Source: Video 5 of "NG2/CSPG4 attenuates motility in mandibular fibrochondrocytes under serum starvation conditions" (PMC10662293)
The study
The authors ask whether NG2/CSPG4, a transmembrane proteoglycan that binds type VI collagen, affects migration of mouse jaw-joint cartilage cells with serum and under serum starvation. They use knockout cells, reporter cells and an immortalized line with a mutated ectodomain.

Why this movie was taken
It is the reporter-cell part. Primary cells from the mandibular condyles of DSRed|NG2 reporter mice were grown to confluence, scratched with a 10 µl pipette tip and filmed in serum-free medium. Only some cells express the reporter: red is DsRed, marking NG2/CSPG4-expressing cells; grey is transmitted light (phase contrast in the methods). Single panel. Coloured lines are TrackMate paths of selected cells, drawn over the images; circles appear to mark tracked positions. Line colours are not explained, and no label says which tracks are DsRed-positive or -negative. 97 frames, 15 min apart, over 24 h. No scale given.

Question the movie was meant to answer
How do DsRed-positive and DsRed-negative cells compare in distance and velocity after a scratch without serum?

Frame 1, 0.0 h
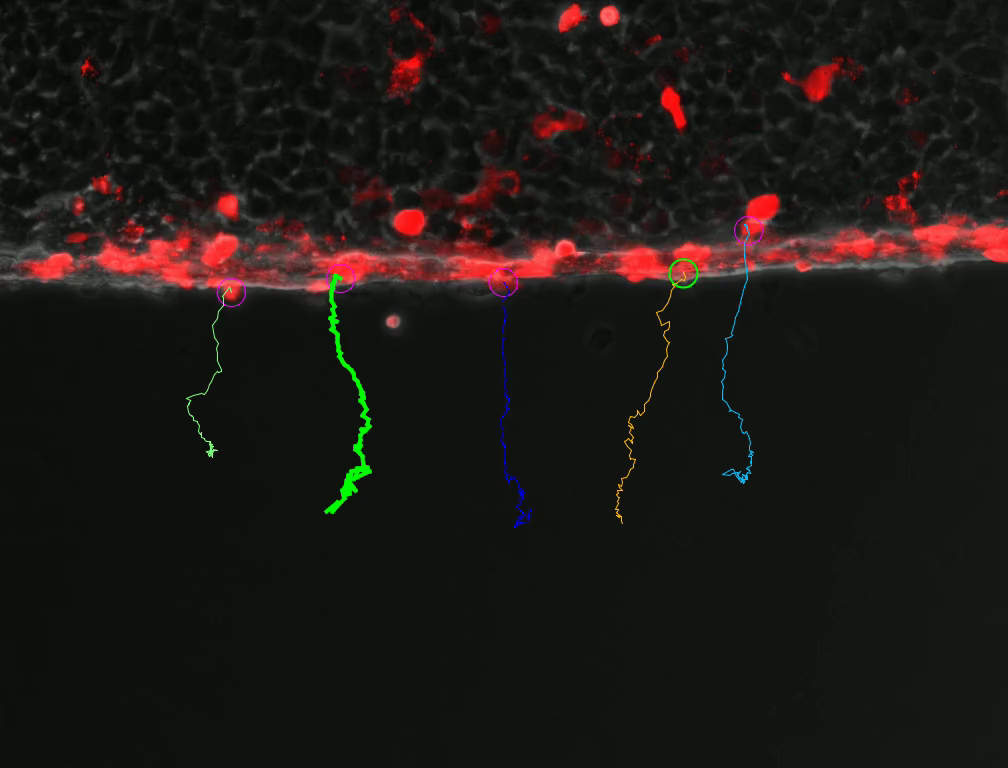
Fibrochondrocytes from the mandibular condyle build and maintain the jaw joint's cartilage, and here they form a confluent sheet that has just lost its neighbours on one side. NG2/CSPG4 spans their membrane, binding type VI collagen outside; in other cells it also signals to the cytoskeleton and influences adhesion and motility. A free edge normally releases cells from contact, letting them polarise, extend lamellipodia and crawl outward. Without serum, growth-factor drive is low, so the test is how well NG2-expressing and non-expressing cells migrate largely on their own resources.

At this point the sheet has not begun to advance: behind the wound, cells are tightly packed in a cobblestone, and the gap is empty apart from a little rounded material. DsRed marks scattered interior cells but concentrates along the margin. That is too early for scratch-induced expression; the dense, phase-bright margin suggests the pipette tip compressed or folded the sheet, stacking labelled cells. Rounded, strongly labelled cells may be loosely attached or damaged. DsRed reports expression, not surface NG2.

The five overlaid tracks already show the selected cells' later paths, all into the gap. Most start within or beside this crowded DsRed-rich margin, so a DsRed-negative identity cannot yet be assigned confidently.

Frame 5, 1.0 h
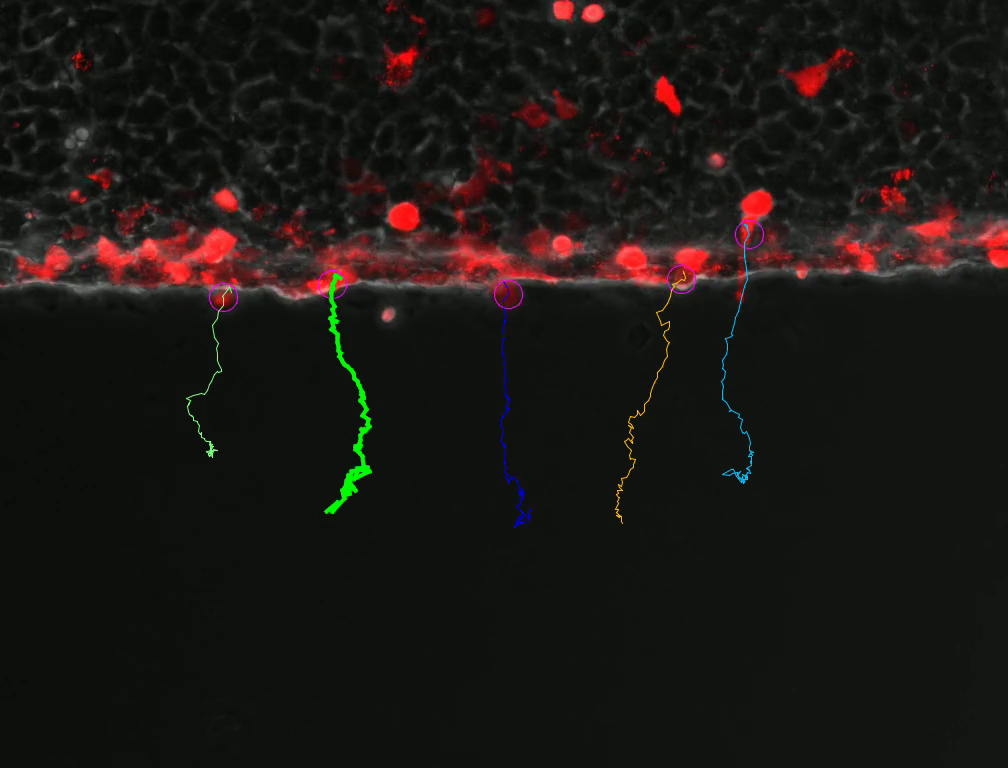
The wounded margin is relaxing and starting to spread: its cells are changing from a compressed rim into a migrating front, though none has broken away yet. Over this hour the smooth edge becomes gently scalloped and creeps a fraction of a cell length into the gap. The advance is real, because the interior cells drift slightly the opposite way. The shallow bulges are probably early lamellipodia, driven by Rac and branched actin once contact is lost on one side.

Behind them, the nearly continuous DsRed band loosens into separate rounded cells and dimmer patches, supporting the idea that the scratch squeezed or folded the rim. Reporter cells rearranging explain this better than a fall in expression within an hour. A small DsRed-positive tip emerges beyond the margin near the rightmost track, perhaps a protrusion from a buried cell.

The middle tracked cell, now at the very front, shows weak DsRed, so reporter-positive cells are among the early movers; overlap still obscures other identities.

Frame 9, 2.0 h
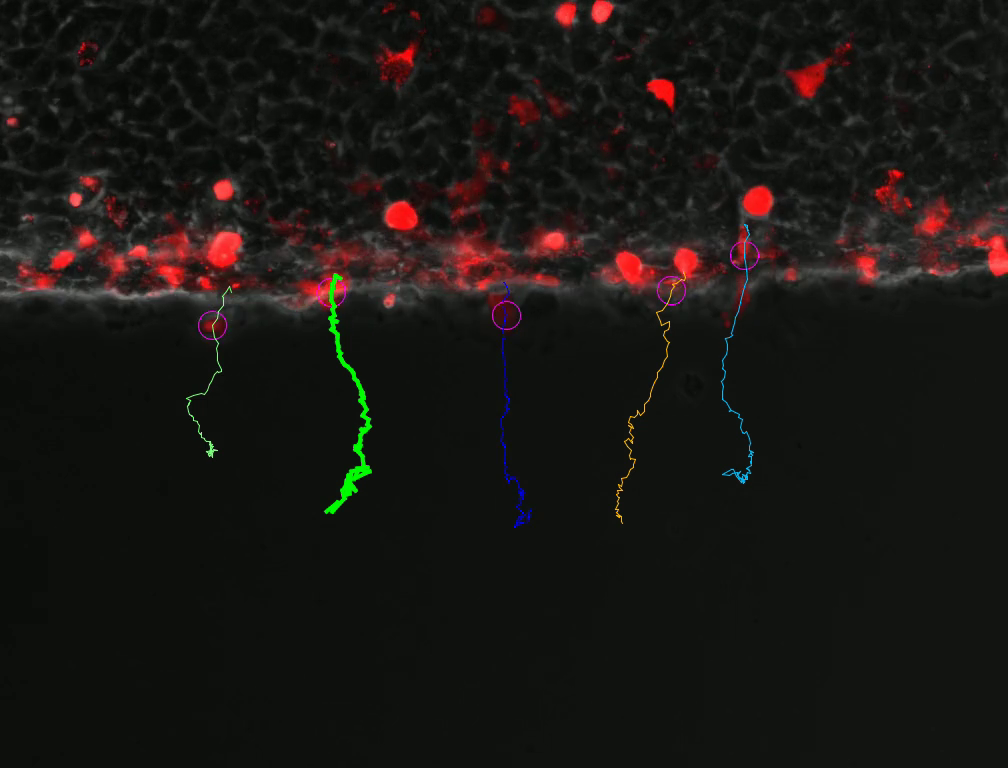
Individual fibrochondrocytes are now crawling out from the wounded rim, each at its own pace. The leftmost tracked cell advances steadily by nearly a cell diameter, the middle and rightmost somewhat less, and the other two barely leave the crowd. The rim's thick, phase-bright ridge hardly moves, while a faint, thin zone spreads ahead of it. The true front is therefore probably flat lamellae emerging from under the compressed material, with actin polymerisation pushing and new adhesions gripping the dish.

The leftmost and middle cells both carry weak DsRed in their bodies, and the rightmost track follows a faint DsRed streak whose tip lengthens into the gap. That supports a protrusion from a partly buried cell. The weak signal could mean low expression or simply flattened cytoplasm.

The brightest, rounded DsRed cells stay almost where they were, so strong reporter signal does not predict movement here; rounding suggests they grip poorly. No clearly DsRed-negative track is yet available for comparison.

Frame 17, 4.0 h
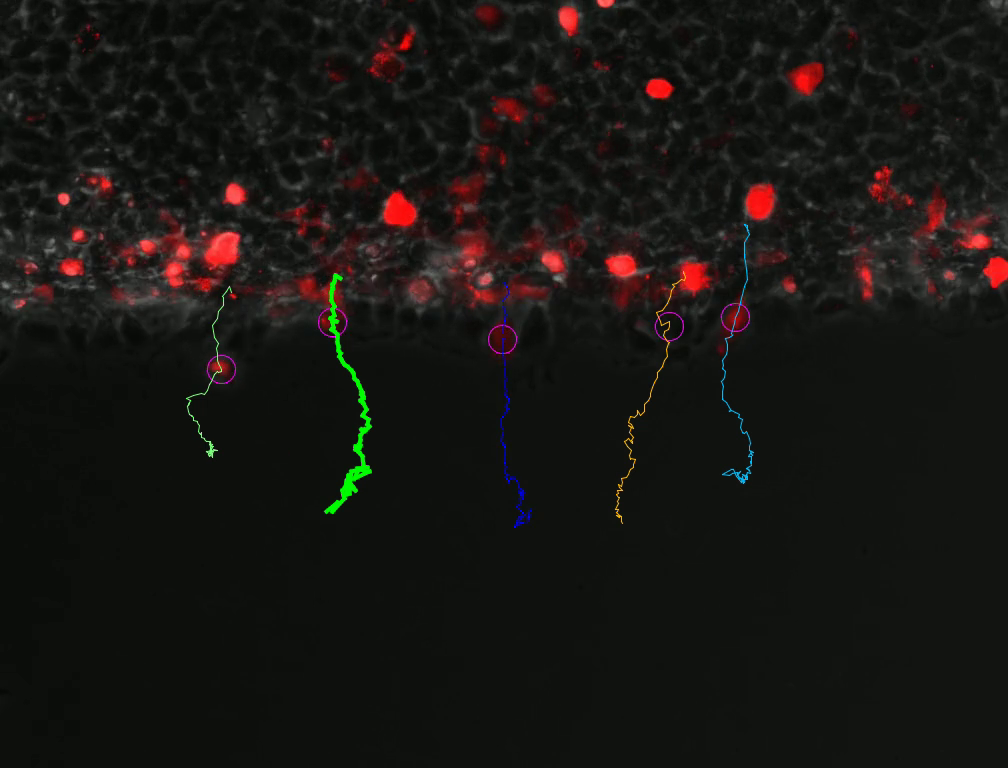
The wound margin is now becoming a true migrating front: the phase-bright ridge disperses and a row of flatter cells emerges ahead of it, joined loosely rather than moving in lockstep. The rightmost DsRed-positive cell travels farthest. Its leading tip gains little ground while its body advances along the streak, fastest after about 3.2 h, turning a long process into a compact cell. This fits a crawling cycle in which the front anchors first, then myosin contraction and rear release probably bring the nucleus forward. The leftmost positive cell also advances steadily, nearly clear of the front.

The fourth tracked cell has separated from its bright neighbour and shows no obvious DsRed, making it the first plausible reporter-negative track. It keeps pace with the slower, faintly positive cells, so reporter status alone does not yet predict speed.

The brightest cells still lag, but some become angular, and the one beside the fourth track grows spiky edges, weakening my earlier suggestion that they grip poorly.

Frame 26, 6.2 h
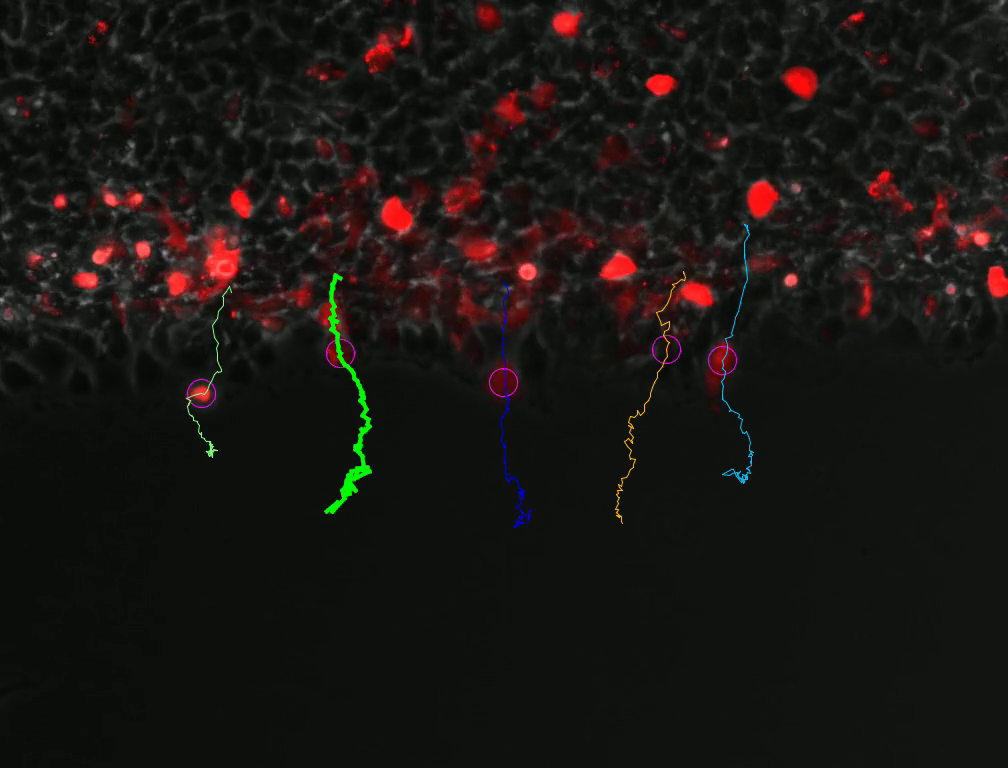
The wound margin is now advancing as a broad, connected sheet. Flat cells with phase-bright borders fill two or three rows ahead of the old rim, and neighbours stay in contact, so pulling by the front cells is probably being passed back through junctions.

The compressed rim keeps unpacking: its DsRed band resolves into many dim, separately outlined cells spreading forward. This looks like stacked reporter cells flattening, although some new expression can't be excluded.

The rightmost and middle DsRed-positive cells move farthest, a little over a cell diameter. The rightmost again sends a DsRed-filled process ahead of its body, supporting repeated extend-and-follow crawling. The leftmost nearly stalls until about 5 h, then resumes and veers sideways. The fourth, apparently reporter-negative cell zigzags and covers the least ground, but only slightly less than the two slower positive cells. One such cell cannot establish an NG2 effect.

The brightest cells still lag: one flattens along the margin, while another rounds up, perhaps detaching or dying.

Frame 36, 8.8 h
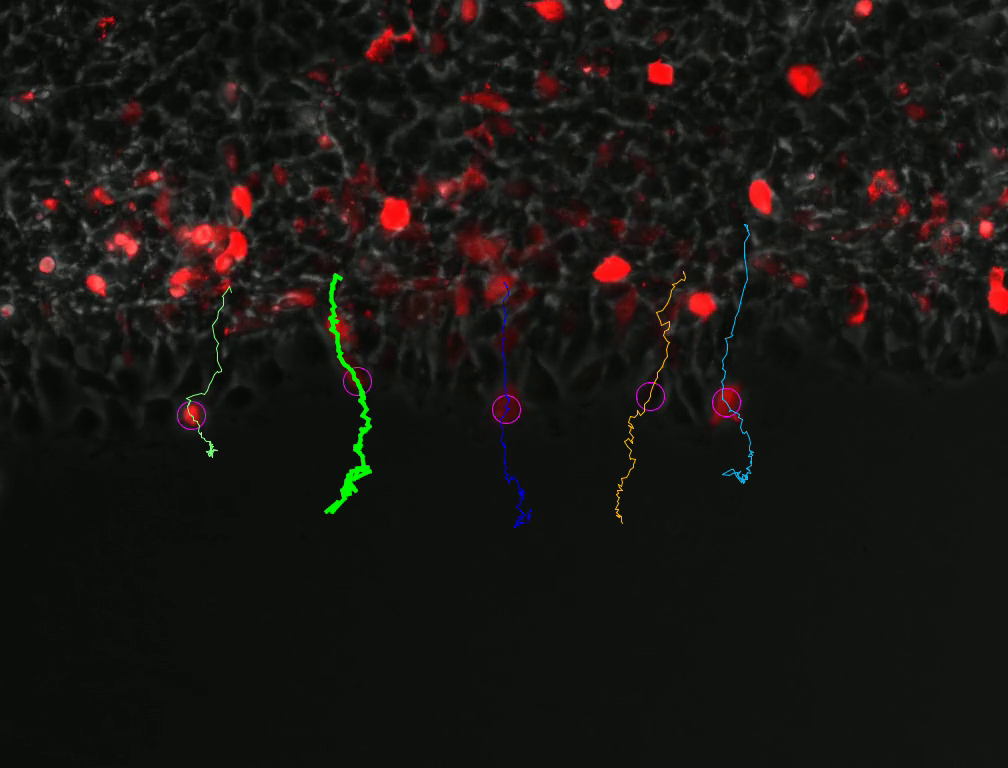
The front now moves as an aligned, cohesive sheet: cells in the first rows, particularly near the middle track, elongate toward the gap while staying in contact. Traction from leading lamellae, transmitted through junctions, probably stretches followers and orients their actin.

All five tracked cells advance, but their ranking changes. The fourth, still without detectable DsRed, goes farthest through steady, directed steps; the rightmost DsRed-positive cell comes next, while the middle and leftmost positive cells cover only about half the fourth's distance. The fourth's earlier lag was therefore not a fixed trait, and visible reporter is not needed for fast movement here. Local crowding or position may matter as much. The second tracked cell keeps a weak DsRed signal in its body throughout, so it is reporter-positive; the stronger DsRed streak behind it is a separate cell that lags as the two part.

The rounded bright cell behind the middle track appears to flatten and dim from 7.5 h, so my suggestion that it was dying looks less likely. The leftmost bright cluster loosens without joining the front.

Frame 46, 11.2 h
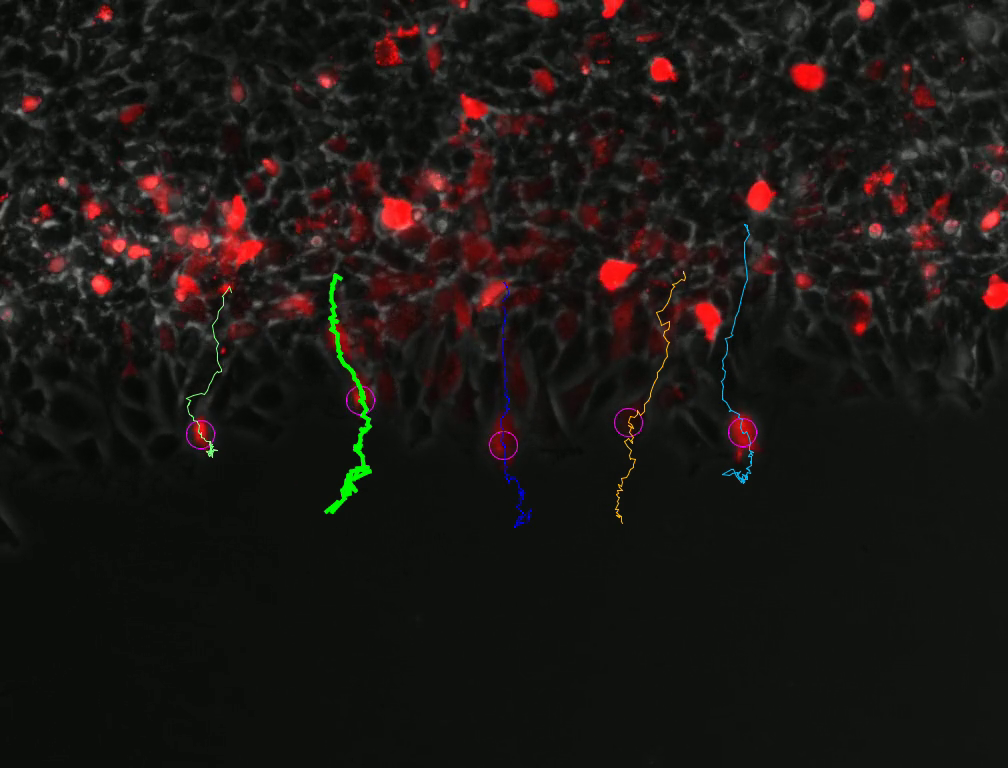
The front keeps moving as a connected sheet, and the pull now seems to reach further back. Several dimly DsRed-positive cells behind the leading row, especially around the middle track, stretch toward the gap. The bright cell beside the fourth track also lengthens and moves forward, while most bright cells deeper in stay put. This weakens my early view that bright cells grip poorly: position relative to the front probably matters too.

The middle and rightmost positive cells and the fourth advance almost equally; the leftmost and second cover little more than half as much. The fourth pauses around 10 to 10.5 h, whereas the rightmost gains most near the end, its DsRed-filled tip again leading. The second cell's weak DsRed strengthens and becomes more compact, so positive cells span slow and fast. The fourth was at background from about 3 h, but a trace of DsRed appears in it from about 10 h, so calling it reporter-negative is becoming less safe.

The dim DsRed patches look broader and brighter; continued unpacking or rising expression could explain this, but focus also appears sharper.

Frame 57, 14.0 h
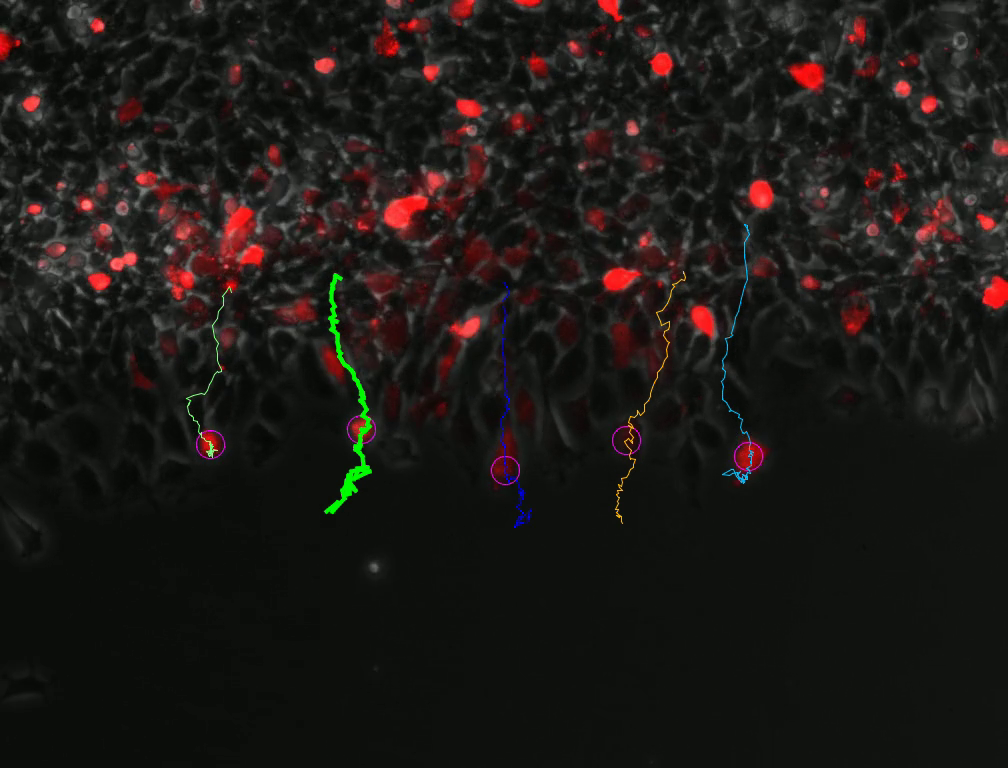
The front is still advancing as a connected sheet, and its movement is being redistributed among neighbours. The second tracked cell, a compact DsRed-positive body, now goes farthest, moving steadily until about 13.5 h. The middle cell hardly moves until 12.5 h, then advances. The rightmost extends a sideways DsRed-filled process, then gathers into a compact body. The leftmost gains least and stalls from about 13 h. The fourth falls between these extremes, and its net distance since wounding lies within the positive cells' range. Its DsRed trace flickers until about 13 h, then is weak but distinct from the unlabelled cells beside it, so it no longer makes a good negative.

A bright reporter cell behind the middle track elongates and shifts obliquely forward, farther than any tracked cell. Strong reporter signal is therefore compatible with movement behind the front, where neighbours probably rearrange to relieve tension.

The dim DsRed patches fade by 12.5 h, return by 13.5 h and weaken again. Focus therefore explains their apparent brightening at 11.2 h better than rising expression. The fourth's signal dips with them but stays up when they weaken, so thickening or new expression may add to it.

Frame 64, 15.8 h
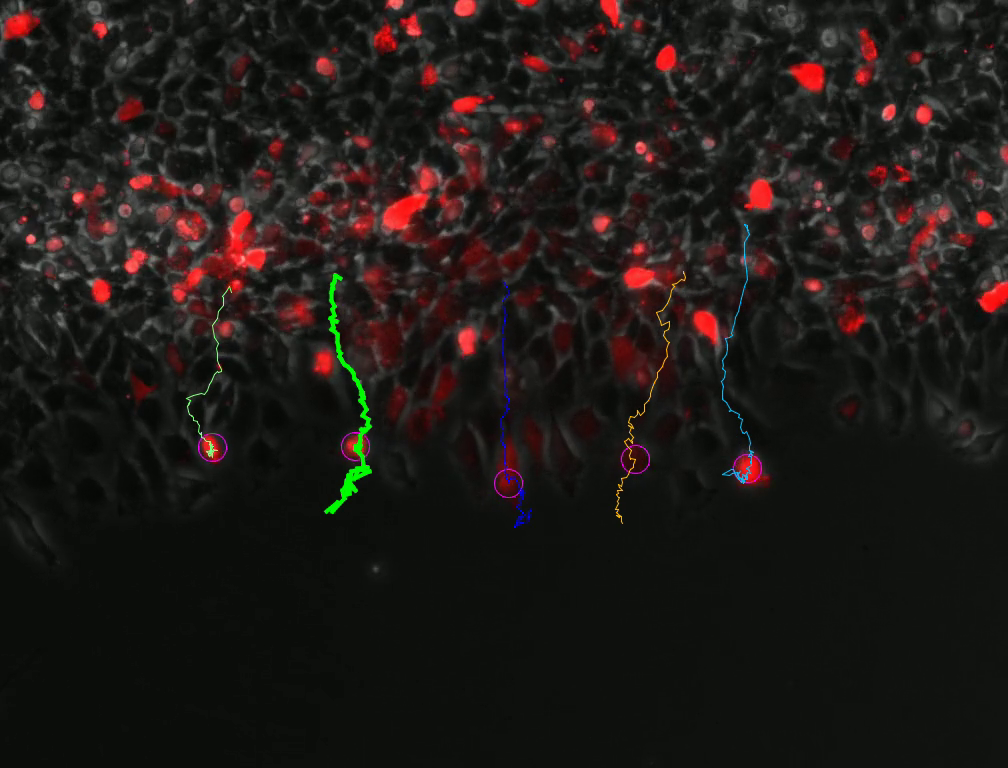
The front is still gaining ground as a connected sheet, but it is slowing unevenly. Four of the tracked cells now move more slowly than their own averages since wounding: the second slips only slightly, the middle and rightmost drop to about half, and the leftmost barely moves. The fourth roughly holds its pace and goes farthest, though its net distance still lies among the others'. Fading growth signalling without serum, or drag from followers, could explain the slowing.

Behind the front, two strongly labelled cells, one near the second track and one behind the middle track, change from spindles to compact bodies. They probably released their trailing attachments and contracted; no division is seen. Compaction concentrates cytoplasmic DsRed, so their brightening need not mean more expression, and focus may add to it.

The fourth cell now carries a weak but steady DsRed signal while unlabelled cells beside it show none, so it is better read as a dim reporter cell than as a negative. All five tracks then follow cells with some DsRed, and the comparison with true negatives is lost.

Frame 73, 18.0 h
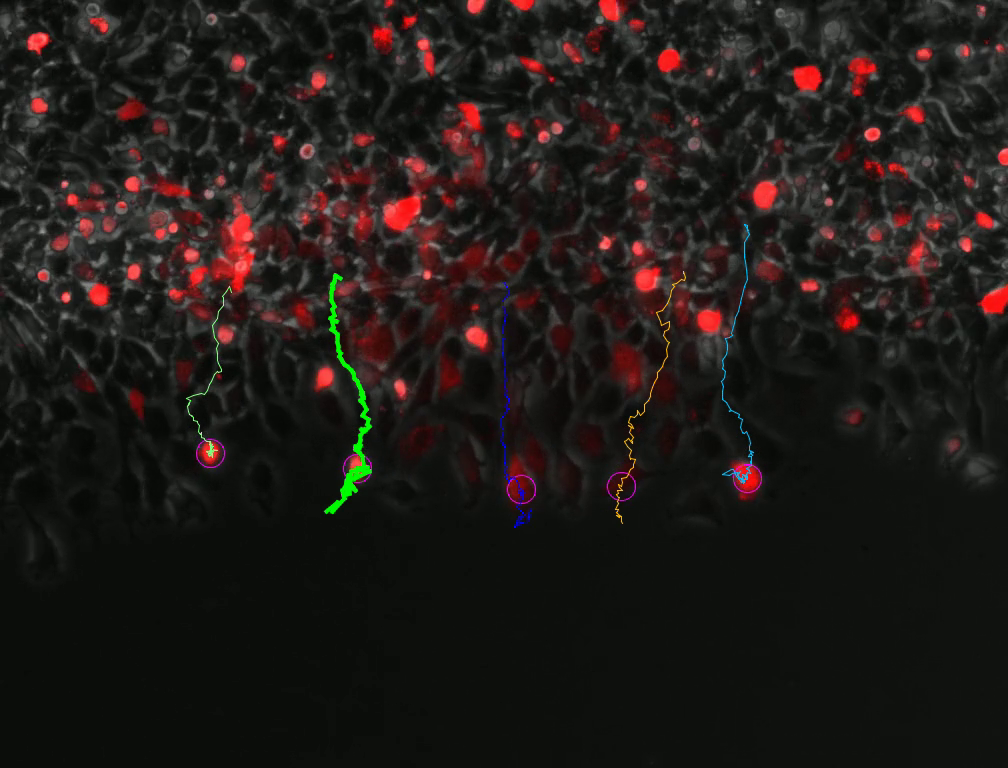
The front is still gaining ground, but the cells in it are increasingly unequal. The fourth cell, dimly DsRed-positive, advances steadily and goes farthest. The second nearly keeps its long-term pace, the middle slows to roughly half its own, and the rightmost and leftmost almost stop. The fourth has now overtaken the middle in net distance since wounding, but the brighter rightmost cell remains ahead. A cell that keeps crawling while its neighbours pause argues against a uniform loss of drive without serum; local adhesion or tension probably contributes.

The rightmost cell pulls in its side process and stays compact, so contraction now yields little advance. Behind the second track, a strongly labelled cell lengthens and then compacts slightly farther forward, supporting extend-and-contract crawling. In contrast, a dim, flat reporter cell nearby becomes a small, bright, rounded body around 17.5 h and has small DsRed specks beside it by 17.8 to 18 h. Rounding concentrates its DsRed; shed fragments would fit early death better than mitotic entry, though detachment is possible and no daughters are visible.

